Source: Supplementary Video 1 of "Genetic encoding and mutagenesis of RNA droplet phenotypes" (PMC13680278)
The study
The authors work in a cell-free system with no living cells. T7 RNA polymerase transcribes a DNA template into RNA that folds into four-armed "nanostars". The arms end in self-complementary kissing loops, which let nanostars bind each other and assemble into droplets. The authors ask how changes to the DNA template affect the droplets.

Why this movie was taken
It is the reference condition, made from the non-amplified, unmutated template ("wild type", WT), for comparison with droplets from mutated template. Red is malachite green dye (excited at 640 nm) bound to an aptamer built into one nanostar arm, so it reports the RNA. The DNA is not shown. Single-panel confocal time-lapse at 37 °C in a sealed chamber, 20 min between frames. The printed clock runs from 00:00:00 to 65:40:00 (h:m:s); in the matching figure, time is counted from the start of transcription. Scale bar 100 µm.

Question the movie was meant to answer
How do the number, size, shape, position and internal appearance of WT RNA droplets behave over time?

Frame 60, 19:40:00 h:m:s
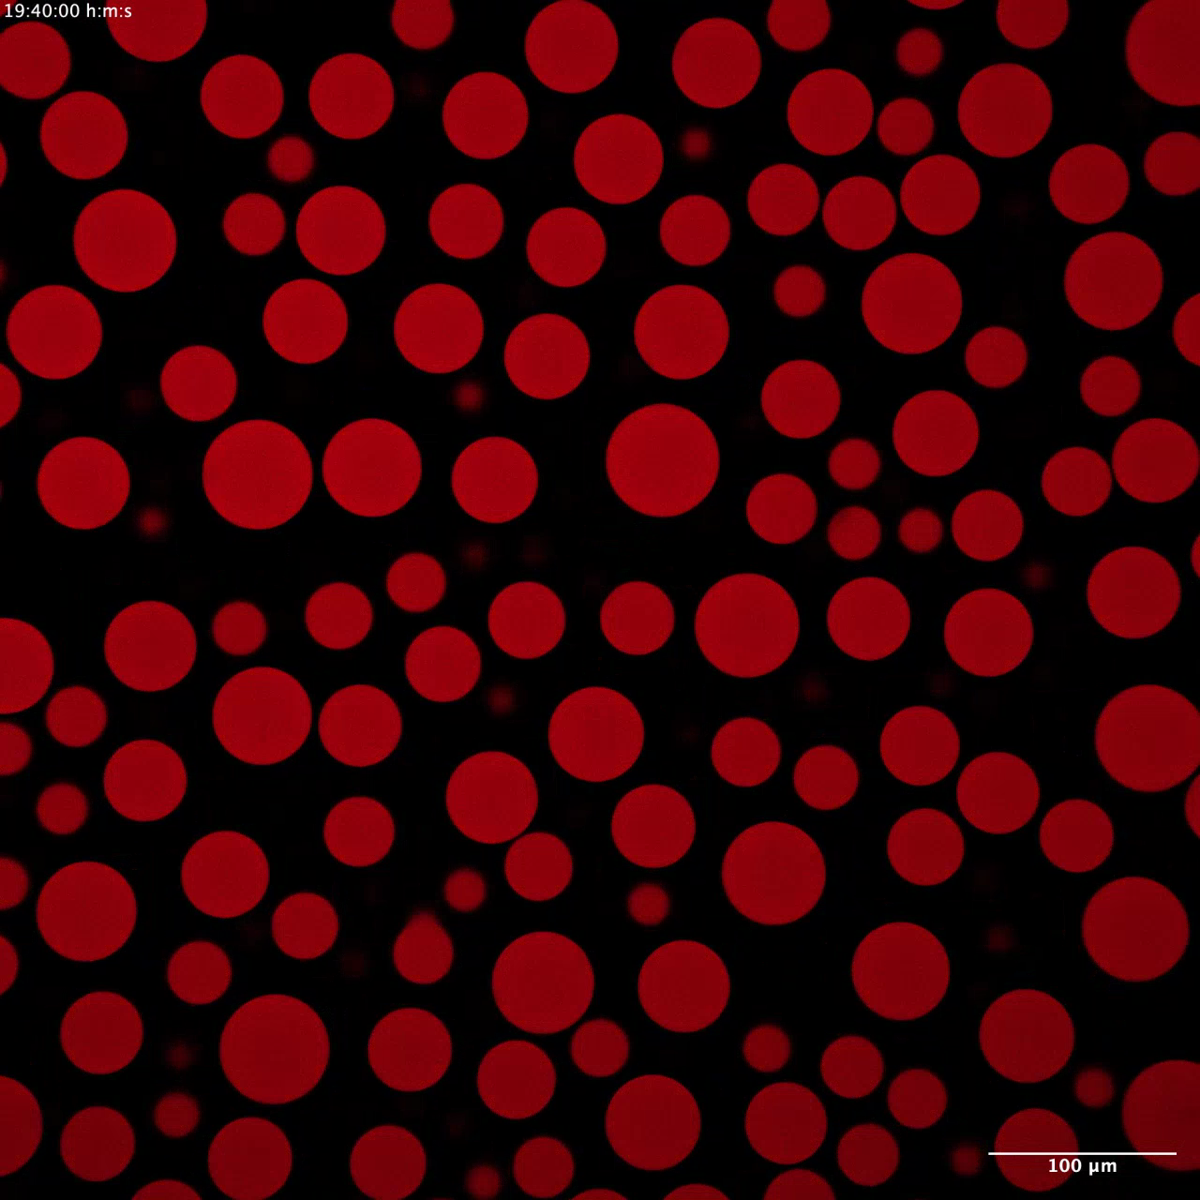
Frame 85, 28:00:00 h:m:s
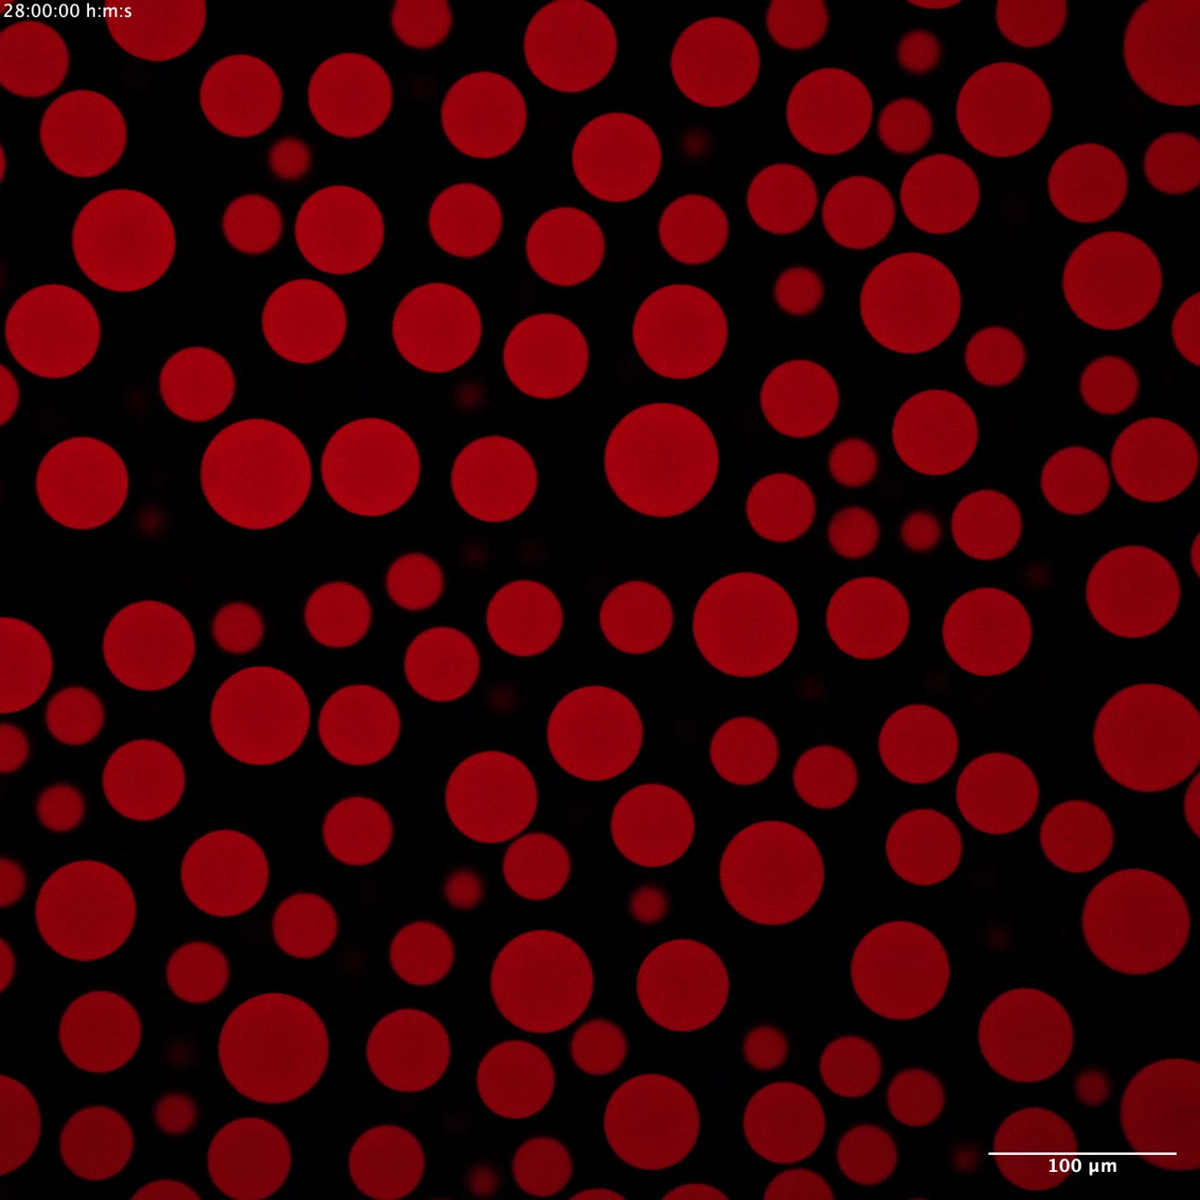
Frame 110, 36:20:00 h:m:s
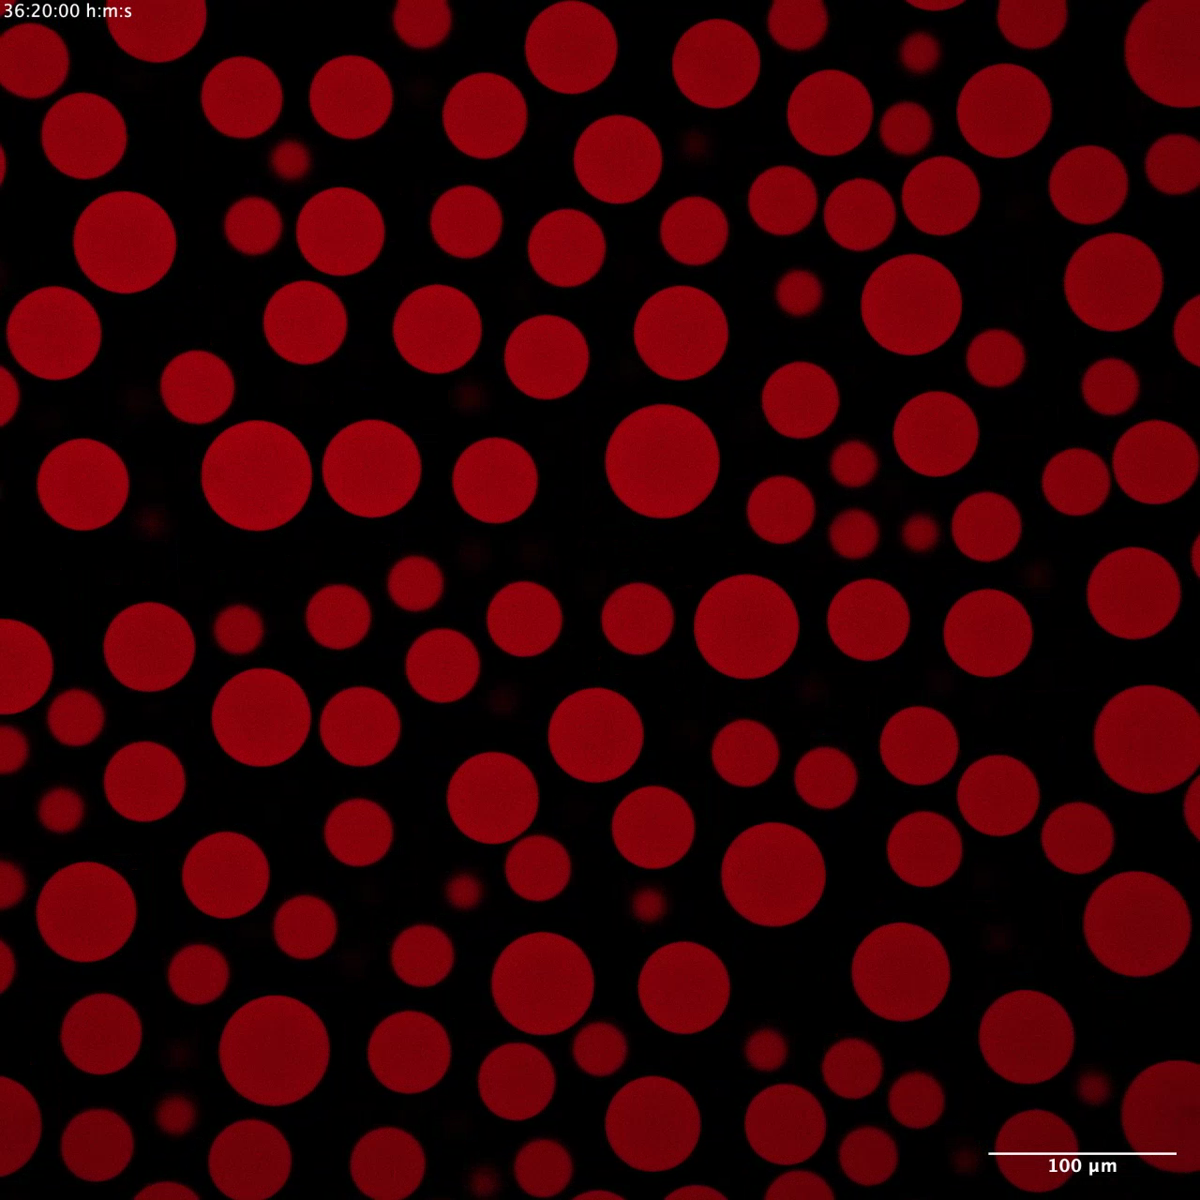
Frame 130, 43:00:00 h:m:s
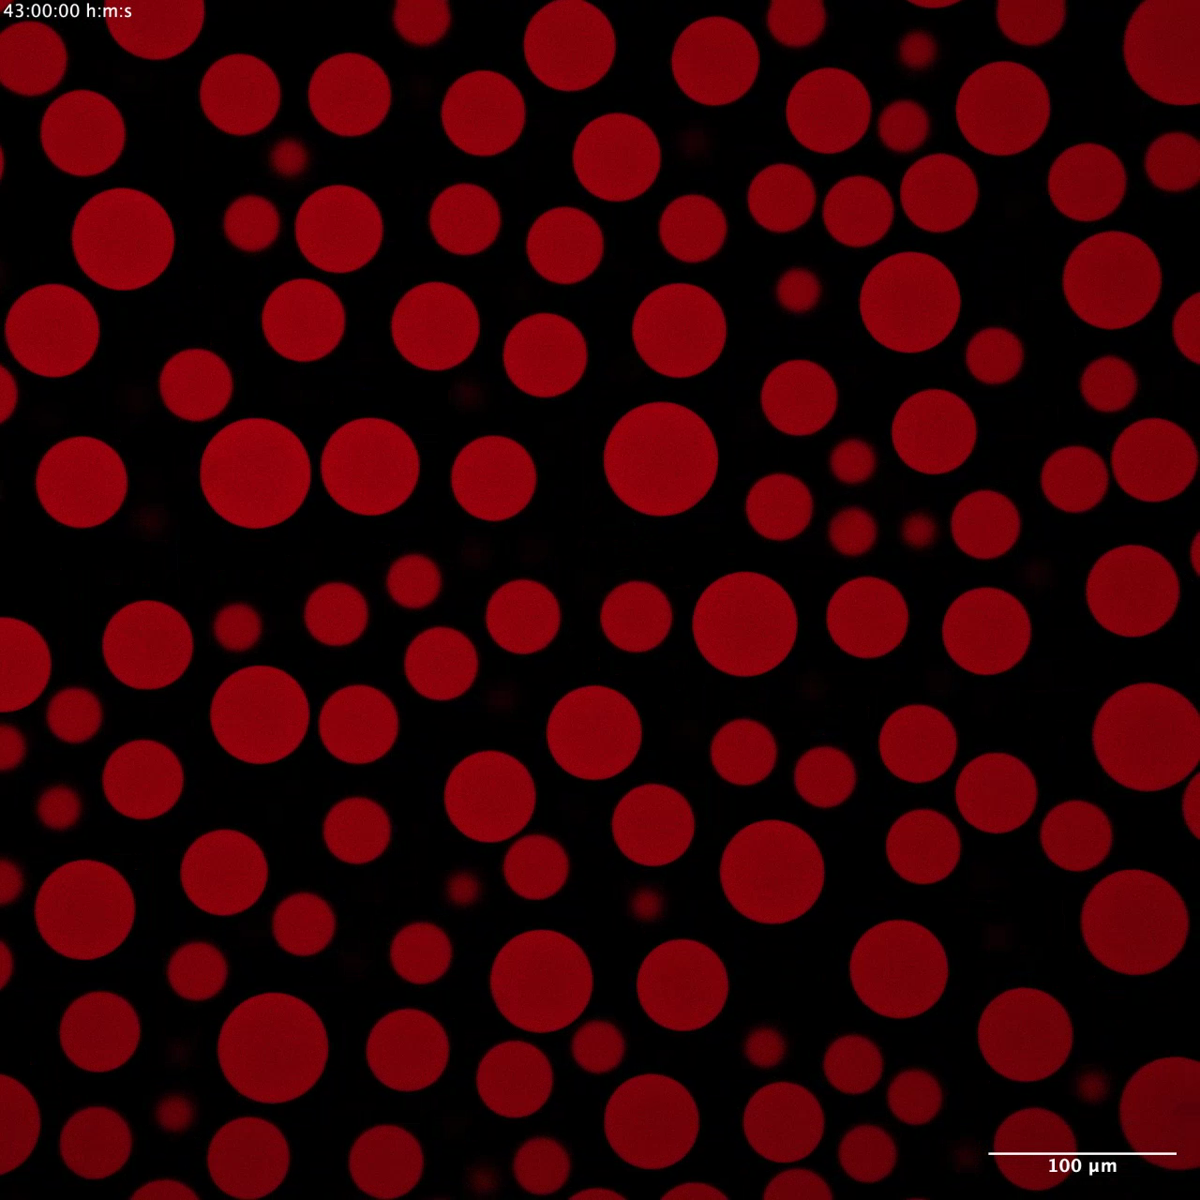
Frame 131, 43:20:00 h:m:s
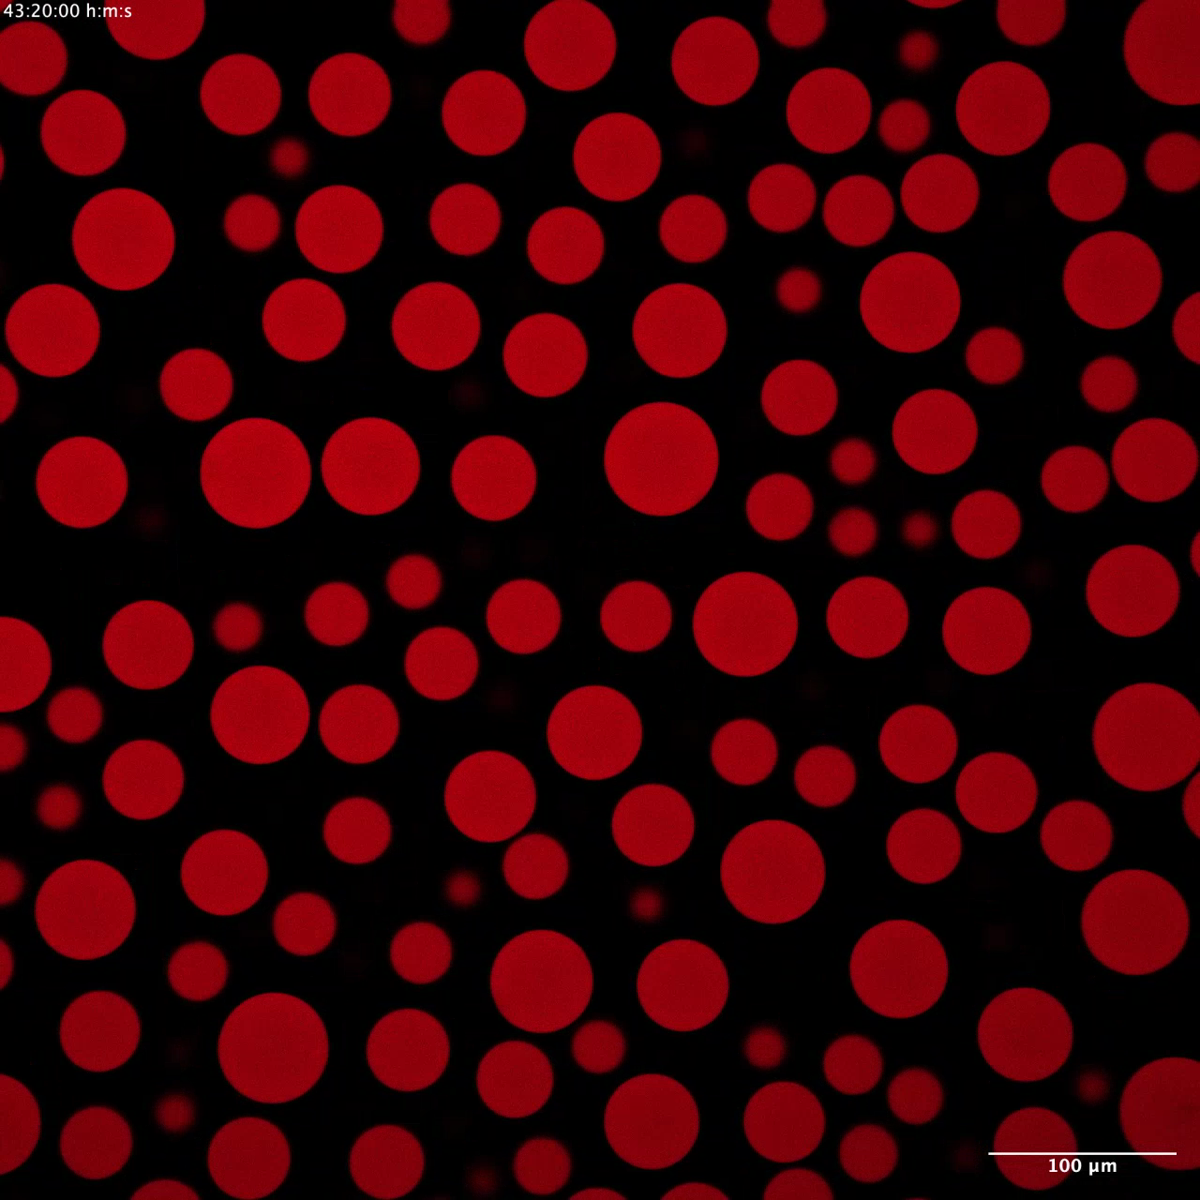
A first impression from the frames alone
Some neighbours that stay unfused for 45 h may already be touching below the focal plane, which would mean fusion is blocked rather than partners being absent. In the frames, close pairs keep a constant narrow gap from about 20 h to the end. The notes read this as lack of contact caused by floor pinning. The notes also infer that small and mid-sized droplets rest on the floor and are cut above their widest point. By geometry, a sphere cut above its equator shows a section narrower than its true width, so the gap between two such sections overstates the real gap, by several µm for mid-sized droplets. Some apparent gaps of 2-5 µm could therefore be real contacts held apart by a thin stable film or by surfaces whose kissing loops are already satisfied. A late loss of fusion competence would then be hidden in a movie that seems to leave late fluidity untested. The contact itself is inferred.

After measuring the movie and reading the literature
Late RNA droplets look unpaired, not fusion-blocked
Close neighbouring RNA droplets probably stay separate for two days because they have stopped growing and hardly move with a micrometre or two still between them, although a few hidden contacts cannot be excluded.

The first reader proposed that RNA droplets that stay separate from 20 h to 66 h may really touch below the focal plane, so that fusion is blocked. The deciding tests, a z-stack of this field and pushing old droplets together, cannot be run here. What follows narrows the idea but does not close it.

The geometric half is right in kind. Small droplets have blurred, shrinking sections while large ones stay sharp, as expected if the plane cuts small spheres above their widest point. Edge blur and two of three volume balances put the plane about 24-26 um above the floor. The authors' z-stack shows near-spherical droplets whose gaps narrow in projection. The stated constancy is wrong: 14 of 14 close gaps widen, with centre distances nearly fixed, mostly because the plane rises about 3 um relative to the droplets.

Corrected for height, 0 of 14 pairs lie below 1 um at plane height 24, 4 at 26 and 5 at 28. With an error near 1 um, contact is possible for 4-5 pairs and shown for none.

The functional half is not supported. A fusion missed by the first reader occurs at 19:40: a mostly hidden droplet moves closer and merges one frame later. WT droplets could thus fuse at the start of the window (1 of 1). In the Mut movie, 4 of 4 late encounters viewed fused, one after an apparent wait of over an hour. Mut is a different material, so this is only supportive. WT competence after 20 h is untested.

The shortage of encounters is measured: a median displacement of 0.28 um in 45 h over 98 droplets and no further growth. That this causes the stop is inference.

Several results point the other way. Four of 10 trackable WT fusions came without a final approach, two after 2-3 h at nearly fixed distance. If the plane is at 26 um, sub-1-um pairs survive many 3 h windows. One volume test favours a still higher plane. The frame-60 pair may itself have waited in near-contact. These keep delayed or blocked fusion at about 10%.

The paper already links Mut motility to encounters and notes fewer fusions of plain droplets after about 9 h 40. The nearest paper explains coalescence by growth into contact, ending as transcription slows; slow kissing-loop fusion and sticker-saturation arrest are also published. 

Verdict: a sound warning about reading gaps from one slice; blocked fusion is unproven and unlikely.

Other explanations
1. Contact with fusion blocked by a stable film or satisfied kissing loops (about 10%). For: the four counter-measurements listed above. Against: fusion at 19.7 h (1 of 1); 0 of 14 pairs below 1 um at height 24; late Mut fusions; model gaps mostly grow slightly (closest pair 1.28->2.52 um at height 24, 0.72->1.55 at 26; but 0.94->0.93 for one pair). Chemistry of the surface is untested.
2. Contact exists and fusion is only slow because the RNA is viscous (about 5%). For: shape relaxation takes roughly half an hour to an hour. Against: that is rounding after a neck forms; no neck is seen in 45 h.
3. Floor pinning (compatible with the best explanation, not separable). Low motion is seen; its cause is not. The authors report minimal wetting and PVA-passivated glass.
4. The narrow gap is entirely a focus artefact: rejected as a whole; section height explains most of the widening and part of the gap size.

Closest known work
Nearest: PMC11567899 (opened), co-transcriptional nanostars of the parent design: early coalescence may come from neighbours touching as they grow, aided by Brownian motion, and size and number plateau when transcription slows. Same explanation; it differs in temperature and template and, in the passages read, gives no pair gaps. What is left as new here is only the height-corrected gap estimate.
PMC13680278 (source, opened): motility-limited encounters, WT versus Mut.
PMC11289419 (opened): kissing-loop variant 3sWT shows no fusion in 3 h at 50 C, 3sv2 fuses over 10 h; hindered fusion of such condensates is already reported, in other designs.
PMC11788481 (opened): simulation in which saturated long-lived sticker bonds stop touching clusters from merging; the proposed mechanism, as theory.
PMC10044877 (search hit only): DNA droplet fusion depends on sticky ends.

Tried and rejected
(a) Plane height from radius change alone: joint fit degenerate (same cost for 16-32 um); edge blur and volume balance used instead, and one of three volume tests disagreed. (b) Loss rate of near pairs: small counts, tracking losses included; losses after frame 60 (up to 2 per bin in frames 62-71) were not confirmed as fusions. (c) The event at frame 31 in a check is a tracking error (gap -11 um) and the first of two calls for the pair at (920,99) is a duplicate; both left out of the 10. The frame-21 event had one frame and was left out. (d) A disturbance at the frame-60 brightness step: no rise in motion. (e) Fluorescence in the gap as a film test: not run. (f) Supp. Fig. 3 projection as proof of contact: rejected. (g) Frame 1 seems to repeat frame 4 (similar counts); irrelevant to frames 60-198.

